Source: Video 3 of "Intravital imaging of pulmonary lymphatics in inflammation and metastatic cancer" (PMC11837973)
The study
The authors hold lung tissue still under a small suction window in living, anaesthetised, ventilated mice, and film the collecting lymphatics that run around pulmonary veins, in normal lungs, inflamed lungs and lungs with metastatic cancer.

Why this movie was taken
It is part of the description of lymphatics during acute lung inflammation, caused by LPS given into the airways (frames are labelled "+ LPS"; the related experiments image about 24 h after LPS). It contains more than one clip. In the opening clip, red is cell membranes (mTmG reporter), green is neutrophils (apparently MRP8-Cre: Rosa26 mTmG mice) and blue is blood plasma protein (Evans blue, injected intravenously). The closing clip shows cell membranes only, in red (probably Rosa26 mTmG). Images are single-plane 2D scans. Scale bar 50 µm. Each clip appears to have its own clock, so times do not run on between clips. Text labels and circles were added by the authors.

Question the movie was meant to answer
How do leukocytes inside lung lymphatic vessels behave relative to the vessel wall and the lymph during inflammation, and is plasma protein present in the lymph?

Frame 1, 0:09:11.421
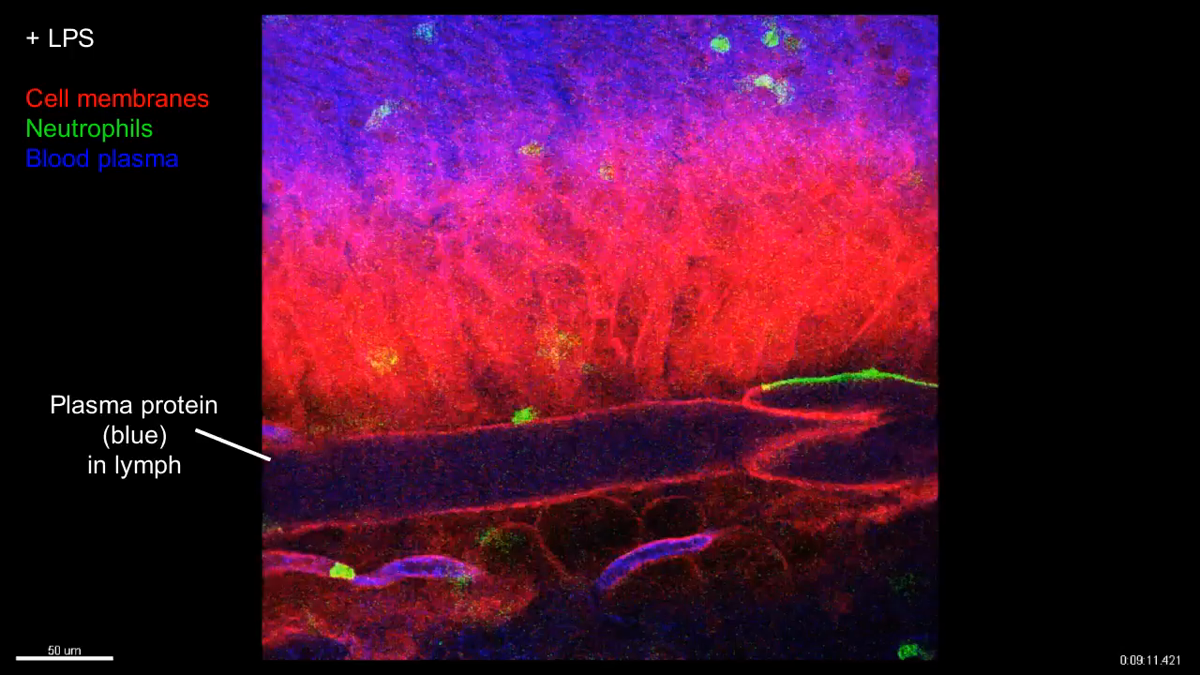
A collecting lymphatic runs beside a large pulmonary vein, separated from it by the vein's thick, membrane-rich wall. Such lymphatics normally take up interstitial fluid, protein and leukocytes and carry them toward the draining nodes, with valves preventing backflow. Here the thin lymphatic endothelium outlines an open lumen, and at one end two membrane leaflets converge into a funnel with a pocket behind each. This looks like a bicuspid valve that would pass lymph from the long segment through the tip, though flow itself cannot be read from one frame.

Airway LPS recruits neutrophils and usually makes blood vessels leakier. Evans blue, which binds albumin, is bright in the vein and small blood vessels and faint but present in the lymph, consistent with plasma protein leaving the blood and draining here. Without an uninflamed comparison, this frame cannot show that LPS raised it.

Neutrophils lie over the vein, against a small blood vessel and at the outer face of the lymphatic wall; none is clearly inside the lymph. The thin GFP-positive strip lining one valve pocket is too long for a typical neutrophil and is probably a recombined endothelial cell. The movie will test whether leukocytes inside lymphatics drift with lymph or hold onto the wall.

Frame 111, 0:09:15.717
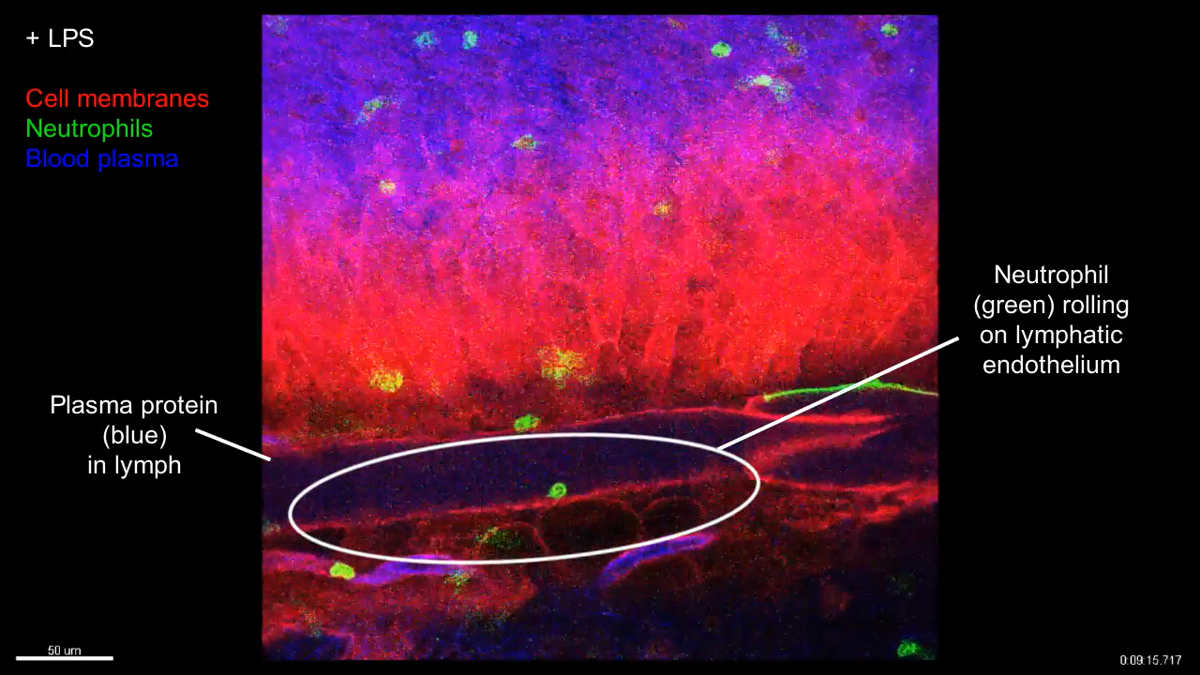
A neutrophil inside the lymph now travels toward the valve, then is held up against the lymphatic wall. It enters at the far end of the segment, slips back some 15 µm, then is swept forward about 115 µm in 0.4 s (roughly 300 µm/s). That is far too fast for crawling, so lymph must be carrying it toward the valve funnel. By about 0:09:14 it has settled beside the endothelium, where over the next 1.5 s it gains only about 5 µm while rocking back and forth by a similar amount.

The authors call this rolling. Brief bonds could brake it: in inflamed cremaster lymphatics neutrophils crawl on raised ICAM-1 (PMC5347029), but at only about 5 µm per minute, and no adhesion molecule is labelled here. Lymph flow may instead have paused, and no second cell in the lumen reports its speed. Cell rotation is not resolved.

The vein wall pushes toward the lymphatic by about 5 µm every 0.6 s, a ventilator-like rhythm, and the cell's small backward slips tend to fall on those pushes. Tissue hardly shifts along the vessel, so it does not explain the long trip. Evans blue remains faint in the lymph.

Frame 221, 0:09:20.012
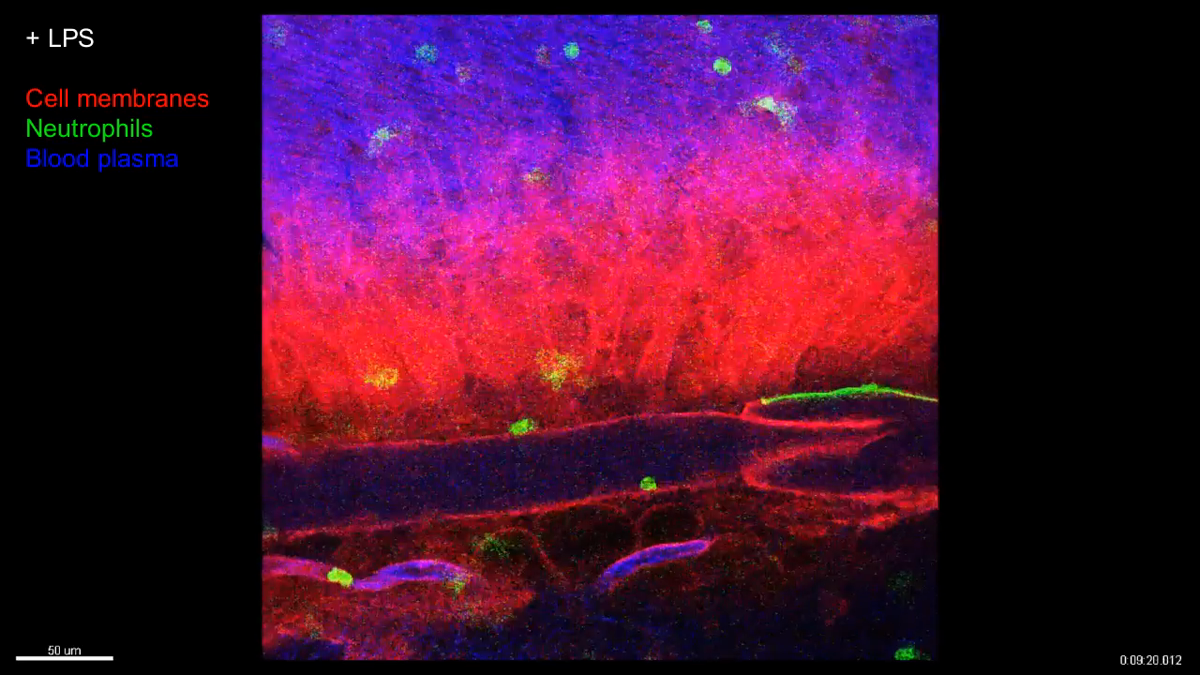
The neutrophil ratchets along the lymphatic wall, forward and partly back with each breath-like cycle, while lymph carries another leukocyte past it. Its net gain is about 45 µm toward the valve in 4.3 s, but single steps forward reach 10-15 µm and are often followed by slips of 5-10 µm. The rhythm, near 0.6 s, matches the pushes of the vein-side tissue, and the slips tend to coincide with them; the tissue itself moves too little along the vessel to account for them.

A GFP-negative, membrane-labelled cell farther from the wall makes the comparison. It enters around 18.3 s, and a similar cell then jumps well over 100 µm forward, slips back about 25 µm and, at about 19.5 s, passes between the leaflets to the level of their tips at roughly 600 µm/s, if this is one cell. Lymph is therefore still flowing while the neutrophil lags at the wall, which argues against a simple pause. Brief adhesive bonds would explain the lag, and so, in part, would slower flow near the wall. No adhesion molecule or rotation is visible, so rolling remains plausible rather than shown.

The valve remains open in this plane, and Evans blue in the lymph shows no clear change.

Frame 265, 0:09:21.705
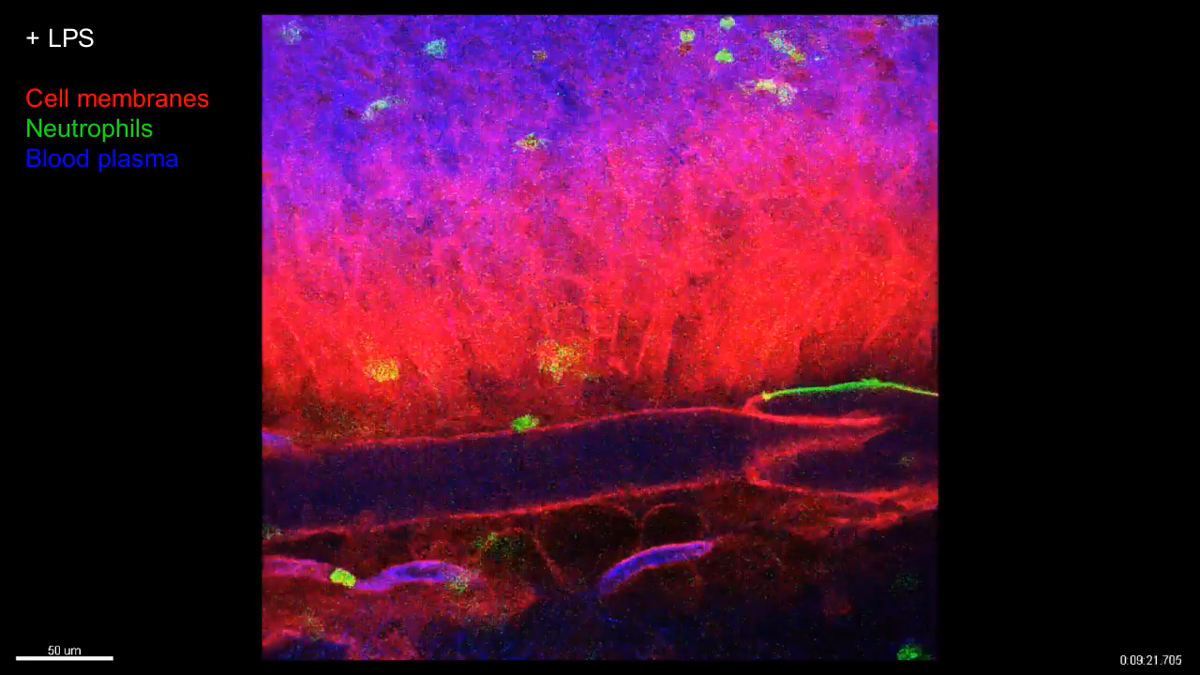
The neutrophil comes off the lymphatic wall and is then swept backward, away from the valve, by lymph that reverses for a moment. It first steps forward about 13 µm toward the leaflets, then lifts some 15-20 µm into the lumen, and in the next 0.13 s is carried about 35 µm back (roughly 270 µm/s) before leaving view. Its last bonds may have broken, or the flow may have pulled it from slow lymph near the wall into faster lymph. Either way, the contrast with its 5-10 µm slips at the wall suggests that the wall had been restraining it.

About half a second later a GFP-positive body appears for one scan against the base of the lower leaflet. It may be the same neutrophil carried forward again, but the gap leaves its identity open. A faint GFP spot beyond the leaflet late in the interval is too weak to identify, so passage through the valve is unproven.

The leaflets stay apart in this plane during the backward surge, so the valve does not visibly close on it. The vein-side tissue pushes toward the vessel as the cell retreats, consistent with ventilation squeezing lymph to and fro. The lymph keeps its faint Evans blue.

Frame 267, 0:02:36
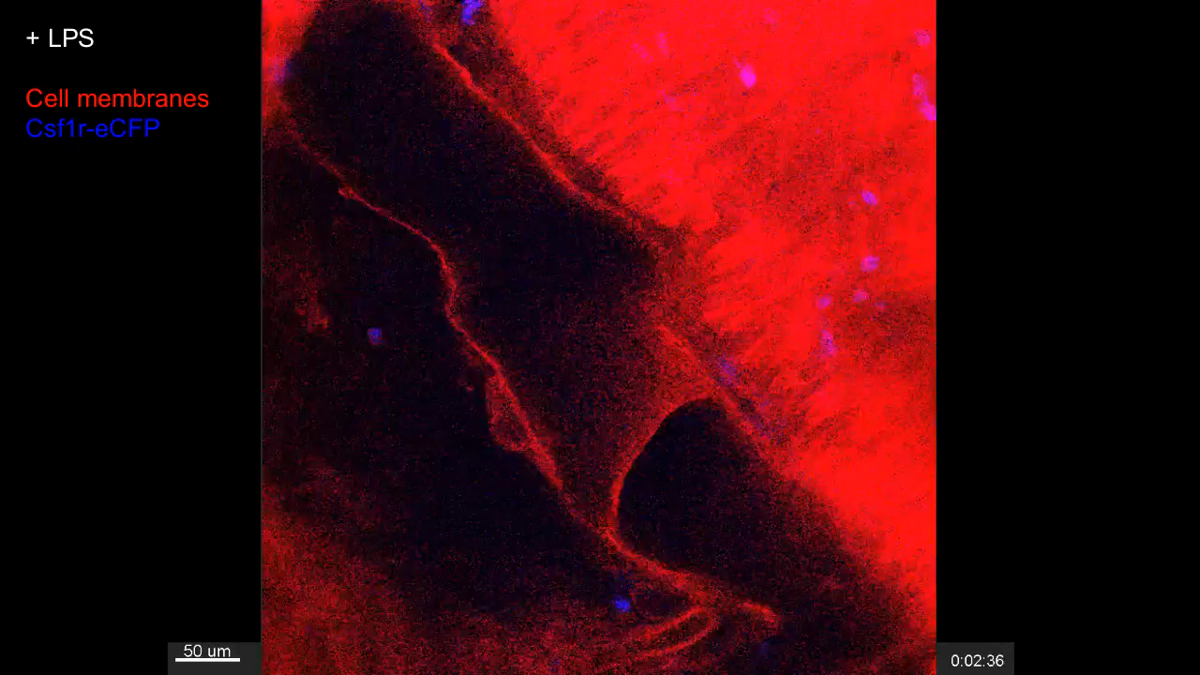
A different collecting lymphatic is now in view, with its own clock, so nothing here continues the neutrophil's journey. This clip turns to mononuclear phagocytes: Csf1r-eCFP marks mainly monocytes and macrophages, though Csf1r reporters elsewhere can also label some dendritic cells and neutrophils. Labelled cells are scattered over the vein and in tissue around the lymphatic, including one beside the wall near the valve. None is clearly in the lymph, so this frame cannot yet show whether they are carried along or held at the wall.

The lymphatic is wide, roughly 100 µm across, and one valve leaflet arches from the vein-side wall to meet the opposite side, enclosing a large pocket. Its bulge toward the long segment suggests lymph pressing from beyond the valve, and little or no gap is visible in this plane. The valve may therefore be closed, but an opening could lie above or below. Plasma is not labelled, so the dark lymph says nothing about protein content.

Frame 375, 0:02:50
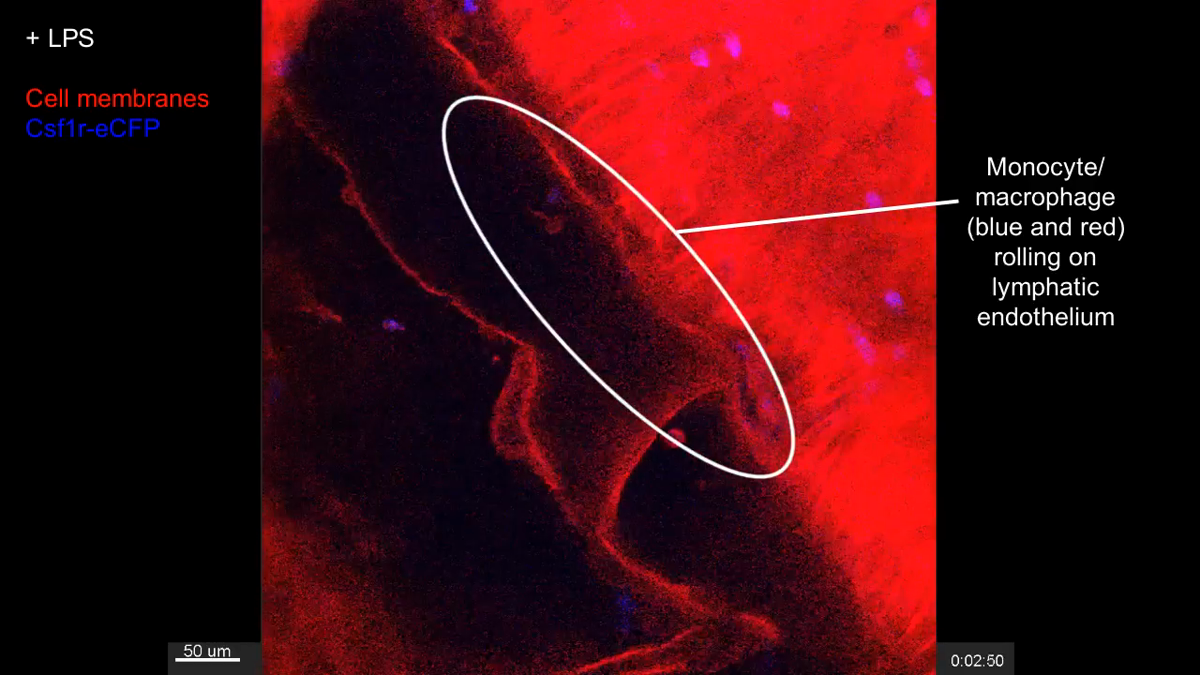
Lymph moves leukocytes toward the valve one after another, rocking each of them to and fro with a rhythm of about 0.6 s. A first, faint cell goes from mid-lumen at 2:40 to the leaflet's pocket side by about 2:42. The next cell drifts forward at a net 20 µm/s, but this average hides swings of 40-60 µm forward and back at 200 µm/s or more. Its slow progress therefore reflects reversing flow at least as much as drag. A third, tailed cell follows, rocking in the same way, while Csf1r-positive cells at the vein-side wall hold their place.

The authors identify cells here as monocytes or macrophages rolling on endothelium, though CFP is faint in these. They travel clear of the walls seen in section, so any contact must be with endothelium just above or below this plane. Large reversals are not what firm bonds would allow, so these cells look mainly carried by lymph.

This forward travel weakens my earlier suggestion that the valve is closed. At about 2:48 the second cell moves from the upstream side to the pocket in about a quarter of a second, after appearing at the leaflet and falling back once. The opening itself is not seen. The bend that travels along both walls with the same rhythm is probably ventilation.

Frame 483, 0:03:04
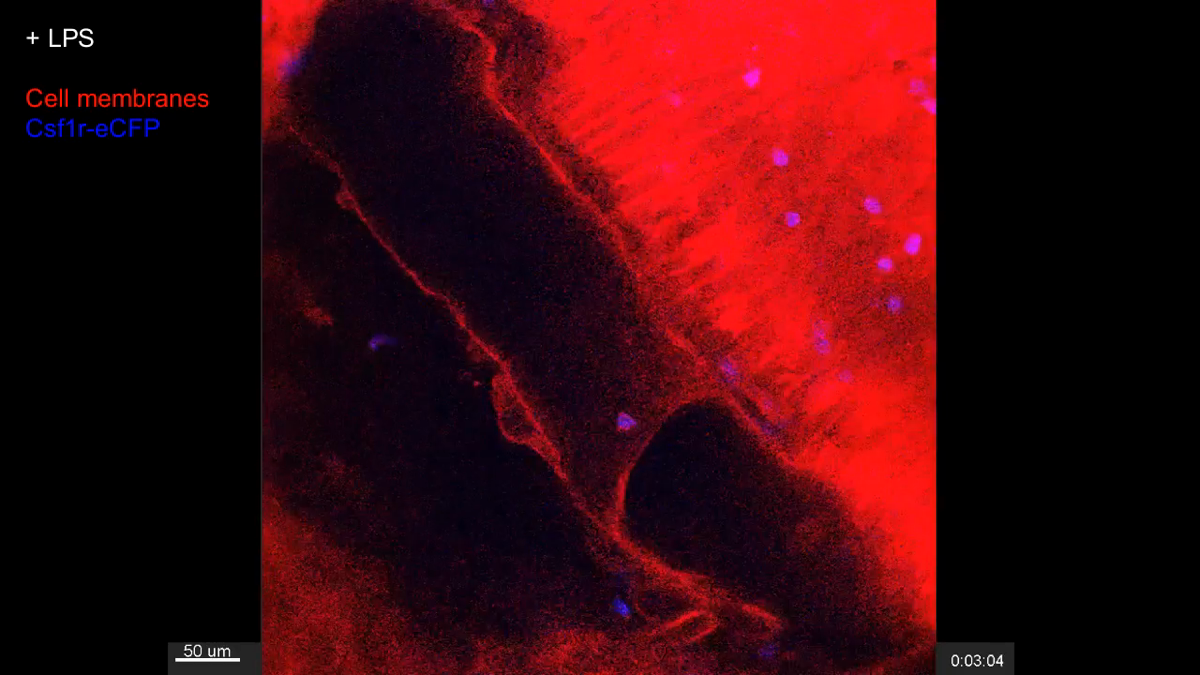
The lymph keeps delivering leukocytes toward the valve, and one is now plainly Csf1r-positive, strengthening the monocyte/macrophage identification. Close to the hazy vein-side endothelium, it drifts forward at a net 14 µm/s from 2:53 to 2:58. A ragged, CFP-negative cell farther into the lumen provides a comparison: with each 0.6 s cycle around 2:55 it swings 50-70 µm, while the Csf1r-positive cell swings only about 15-30 µm. Something near the wall restrains the Csf1r-positive cell. Brief adhesion would do this, supporting the authors' reading of rolling, but slower flow next to the wall would too. Neither bonds nor rotation can be seen.

Both cells then reach the far side. A ragged cell, probably the same one, is in the pocket by about 2:58. The Csf1r-positive cell meets the leaflet near 2:58.5, falls back, and by 2:59 lies in the pocket, about 80 µm on within a quarter of a second. It must slip past the leaflet near its vein-side end or outside this plane, since no gap is visible here.

By 3:04 it has gone from the pocket and a labelled cell lies on the leaflet's upstream side. It could be a new arrival or one washed back; its approach is unseen. Csf1r-positive cells at the vein-side wall stay put.

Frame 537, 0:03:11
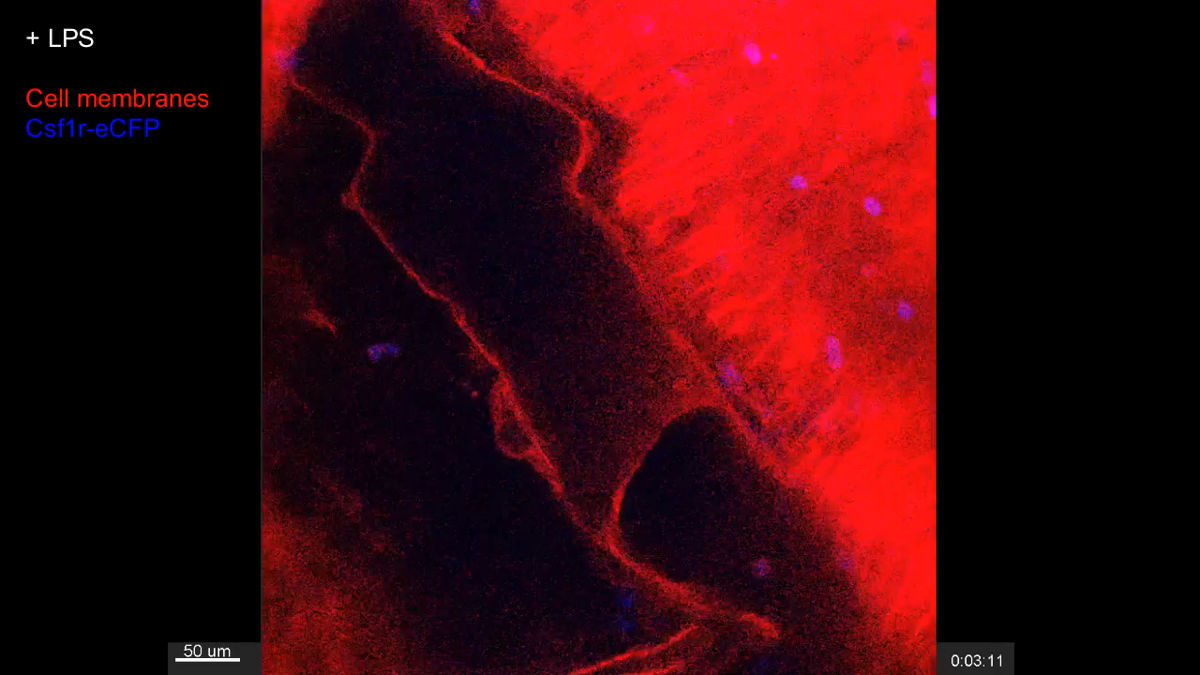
Lymph carries Csf1r-positive leukocytes to and fro across the valve, so passage here is a back-and-forth process rather than a single release. The labelled cell on the upstream side at 3:04 is drawn about 80 µm away from the leaflet by 3:05. At 3:06 a labelled cell lies in the pocket and then against the leaflet's far side; a moment later one is upstream again. From about 3:06.8 to 3:07.4 it lies along the leaflet, and by 3:07.6 one is back in the pocket. At 3:08.4 a labelled streak spans the leaflet, as expected of a cell moving across its position during the scan. After that a labelled cell rocks on the far side until about 3:10. This may be one cell shuttling or two close together.

The half-second beside the leaflet could include brief contact with its endothelium. But tissue is bending at that level at the same time, which can smear a cell's outline, so its flattened look is weak evidence for adhesion.

Crossing solid tissue this fast is unlikely, so cells probably slip through an opening above or below this plane, and the apparent return suggests that the valve does not fully block backflow. The space I called a pocket is therefore probably continuous with the downstream lumen. Both walls bend together while lumen width holds, pointing to ventilation rather than contraction.

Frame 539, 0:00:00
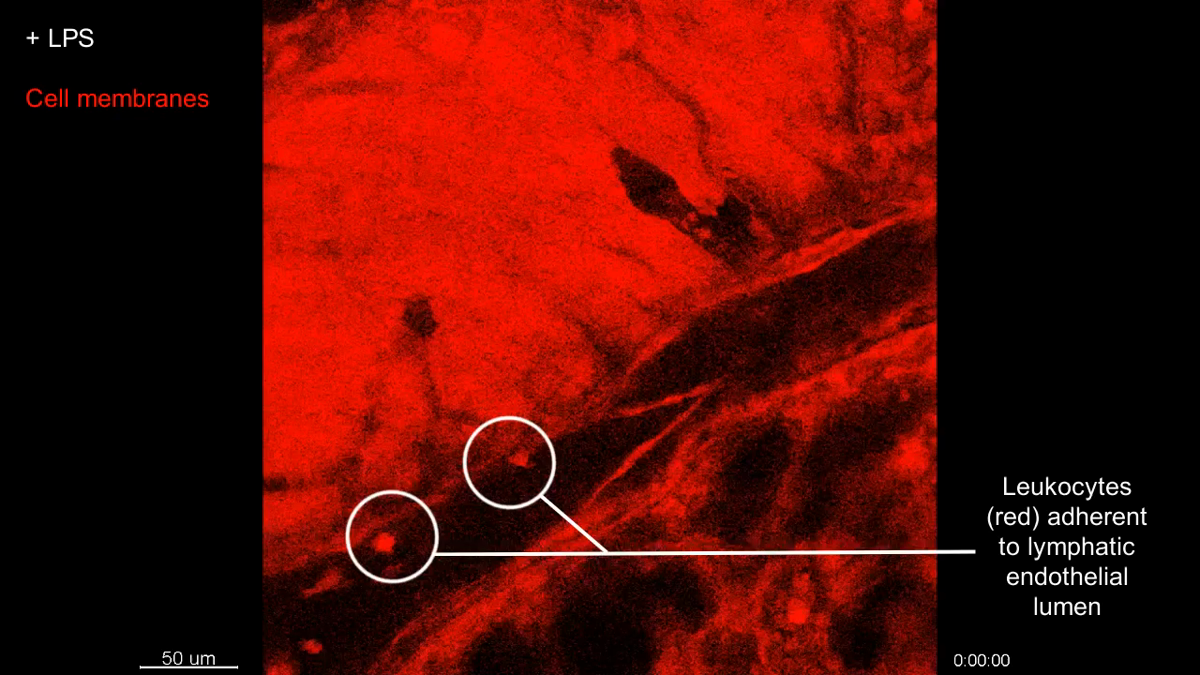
A third collecting lymphatic, with its own clock, now raises the question of whether leukocytes can arrest on the lymphatic wall rather than roll or drift. The authors mark two membrane-bright cells, about 10 µm across, as adherent to the luminal endothelium. Both lie along the vein-side wall, roughly 80 µm apart, and similar bodies lie farther along the vessel. One frame cannot separate firm adhesion from a cell passing by; that needs them to hold position while lymph or other cells move past. With only membranes labelled, they could be neutrophils, monocytes or lymphocytes, and plasma protein cannot be assessed.

Two valve leaflets converge into a narrow funnel whose wide mouth faces the marked cells, placing them probably upstream, though flow is not yet visible. The tips nearly meet in this plane, which does not prove closure. If the cells are attached, inflammation-induced endothelial adhesion molecules or leukocyte integrins could hold them, but neither is labelled.

